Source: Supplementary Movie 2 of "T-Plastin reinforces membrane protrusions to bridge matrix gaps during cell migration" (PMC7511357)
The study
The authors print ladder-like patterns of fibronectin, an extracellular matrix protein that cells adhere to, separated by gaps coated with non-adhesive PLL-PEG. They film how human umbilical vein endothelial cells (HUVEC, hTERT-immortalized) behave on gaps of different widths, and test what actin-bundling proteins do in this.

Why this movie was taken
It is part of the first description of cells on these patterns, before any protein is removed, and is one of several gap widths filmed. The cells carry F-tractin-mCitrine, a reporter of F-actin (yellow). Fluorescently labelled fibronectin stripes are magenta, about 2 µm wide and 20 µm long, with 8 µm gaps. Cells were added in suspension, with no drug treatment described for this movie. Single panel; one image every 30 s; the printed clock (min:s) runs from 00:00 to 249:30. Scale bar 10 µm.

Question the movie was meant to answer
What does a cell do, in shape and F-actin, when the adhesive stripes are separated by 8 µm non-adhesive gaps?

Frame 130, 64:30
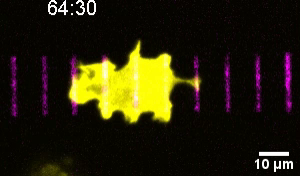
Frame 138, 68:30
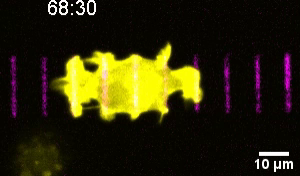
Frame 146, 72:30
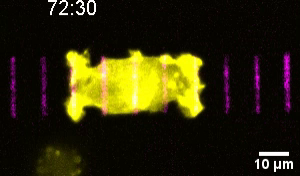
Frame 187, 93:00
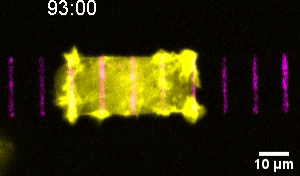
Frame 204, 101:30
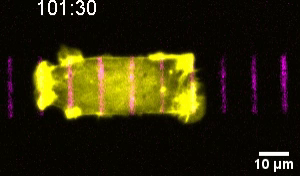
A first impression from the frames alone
Collapsing sheets may leave the spikes that capture the next stripe. Seen: a flap or sheet repeatedly comes just before the narrow process that holds. A flap at 62:00 is replaced by long spikes at 62:30. A sheet at 93:00 leaves one spike at 93:30. A sheet at 112:30 falls back to a few spikes within 30 s, and one spike touches the seventh stripe by 113:30. A flap at 209:00 precedes the finger at 209:30. Known: actin bundles (microspikes) can form inside lamellipodia. Inference: some spikes may be ribs exposed when an unanchored sheet retracts, not filopodia grown from scratch. Bundling would then work by resisting collapse rather than by pushing tips outward. The 142:30 and 231:30 spikes had no obvious preceding sheet, so there may be two routes.

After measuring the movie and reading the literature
One spike may outlive a collapsing sheet
In one blood-vessel cell crossing non-sticky gaps, five of six new stripe contacts began with a thin spike, but only one of the six clearly followed the collapse of a sheet at the same place, so collapse is at most an occasional source of the spikes.

The test that matters, whether a capturing spike already existed as a rib in the sheet before it, cannot be run at one frame per 30 s without a tip or bundler marker. What follows is about order and position only, in one wild-type cell.

The reader proposed that collapsing sheets leave the spikes that catch the next stripe. One of four cited events clearly fits. At 112:30 a sheet covers most of the gap; 30 s later several spikes stand near its former margin; by 113:30 one reaches the seventh stripe, and contact holds some four minutes later. No rib is resolved in that sheet. At 62:00 a flap precedes spikes, but the furthest process moves about 8 um in one frame, so exposure alone cannot explain it. At 93:30 the spike vanishes, and a second, serrated sheet makes the contact. At 209:00 a faint spike precedes the flap.

Across six new contacts in this cell, five began with a spike or finger; one clearly, and one ambiguously, followed a local sheet. In one T-plastin knockout cell, four of five viewed contacts began with a spike, without clear collapse, though not every frame was viewed.

The measurements do not all point my way. Spike onsets were preceded by somewhat more local sheet than chance (p from 0.038 to 0.19 across five thresholds), and onsets in the top tenth of sheet extent exceeded expectation at every threshold. The knockout leaned the same way (p=0.087, five onsets). All 12 tips passed the earlier sheet at threshold 16, but not at thresholds 12, 20 and 25; for the best event the gain ranges from 0 to 3.6 um. Thus some link between sheets and spikes is likely, but not that most captures use it.

The paper says that on 6-8 um gaps filopodia touch first and a broad F-actin wave follows, citing this movie, and that T-plastin strengthens protrusions against membrane tension. I found no report of collapse before capture, but Supplementary Figs S1d and S4F, Fig. 5 and the Supplementary Information were not opened, so this is provisional. Formation of filopodia from transient lamellipodia is established (PMC2229861); cycles of both structures in spreading cells are too (PMC2639383).

I judge this one possible example of a known process at a non-adhesive gap. Cause, shaft continuity and any role for bundling remain untested. Imaging at 1-3 s would decide.

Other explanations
A. Capturing spikes are mainly exposed ribs (strong form), about 8%. For: event 226-228; top-decile excess at all thresholds; at threshold 25 the f228 tip equals the old margin; knockout lean (p=0.087). Against: 1 of 4 cited events and 1 of 6 contacts fit; 93:30 spike did not capture; order reversed at 209:00; no rib resolved at 226.
B. Coincidence of two frequent structures, about 20%. For: sheets occupy most frames at some edges; p=0.19 at threshold 12; the other top-decile onsets at threshold 16 (f175, f188, f362) come well before the next lasting contact on their edge. Against: top-decile excess at every threshold.
C. Passive retraction fibres or focus changes, about 7%. For: fits a sheet withdrawing; focus change could explain the 8 um jump at 62:30. Against: at 228-230 the process wobbles and reaches past the stripe, over a surface meant to be non-adhesive.
D. A spike first, then a sheet fills round it and withdraws (183-188, 415-420). Compatible with the best explanation for those two events; not separable at 30 s.

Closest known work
Nearest opened: PMC2229861 (passages): filopodia form from lamellipodia by convergence of filaments, and the parent lamellipodia are 'quite transient'. Same: sheet to spike. Different: no non-adhesive gap or stripe capture. What is left as new is one event in which a spike following a sheet collapse goes on to hold the next stripe.
PMC7511357 (source; passages and Fig. 1 opened): filopodium-first contact on 8 um gaps; sheet-to-spike order not reported in what I read.
PMC2639383 (passages): cycles of filopodia and lamellipodia in spreading cells; filopodia do not need an adhesive surface on fibronectin/BSA stripes; retraction fibres defined by static tips. No collapse-to-capture.
PMC4167701 (one passage and abstract): local lamellipodial advance and retraction promote filopodial shaft-adhesion maturation; uniform fibronectin and gels.
PMC7296148, PMC3791455 (abstracts only): filopodia embedded in flowing lamellipodia; filopodial hook followed by local lamellipodium.

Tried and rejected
The strict spike detector missed faint spikes; a more permissive one was run at five thresholds. 'Any sheet in the previous frame' was dropped because sheets are nearly always present at some edges; rows local to the spike were used instead. The statement that all tips outgrow the sheet was narrowed to threshold 16 after rechecking a check. The 93:30 capture and the 209:00 order were rejected frame by frame. Collagen movies at 5 s were considered for shaft tracing but were sampled sparsely and have no gaps. Needed but not possible here: 1-3 s imaging with a membrane and tip marker, Arp2/3 inhibition, more wild-type cells.

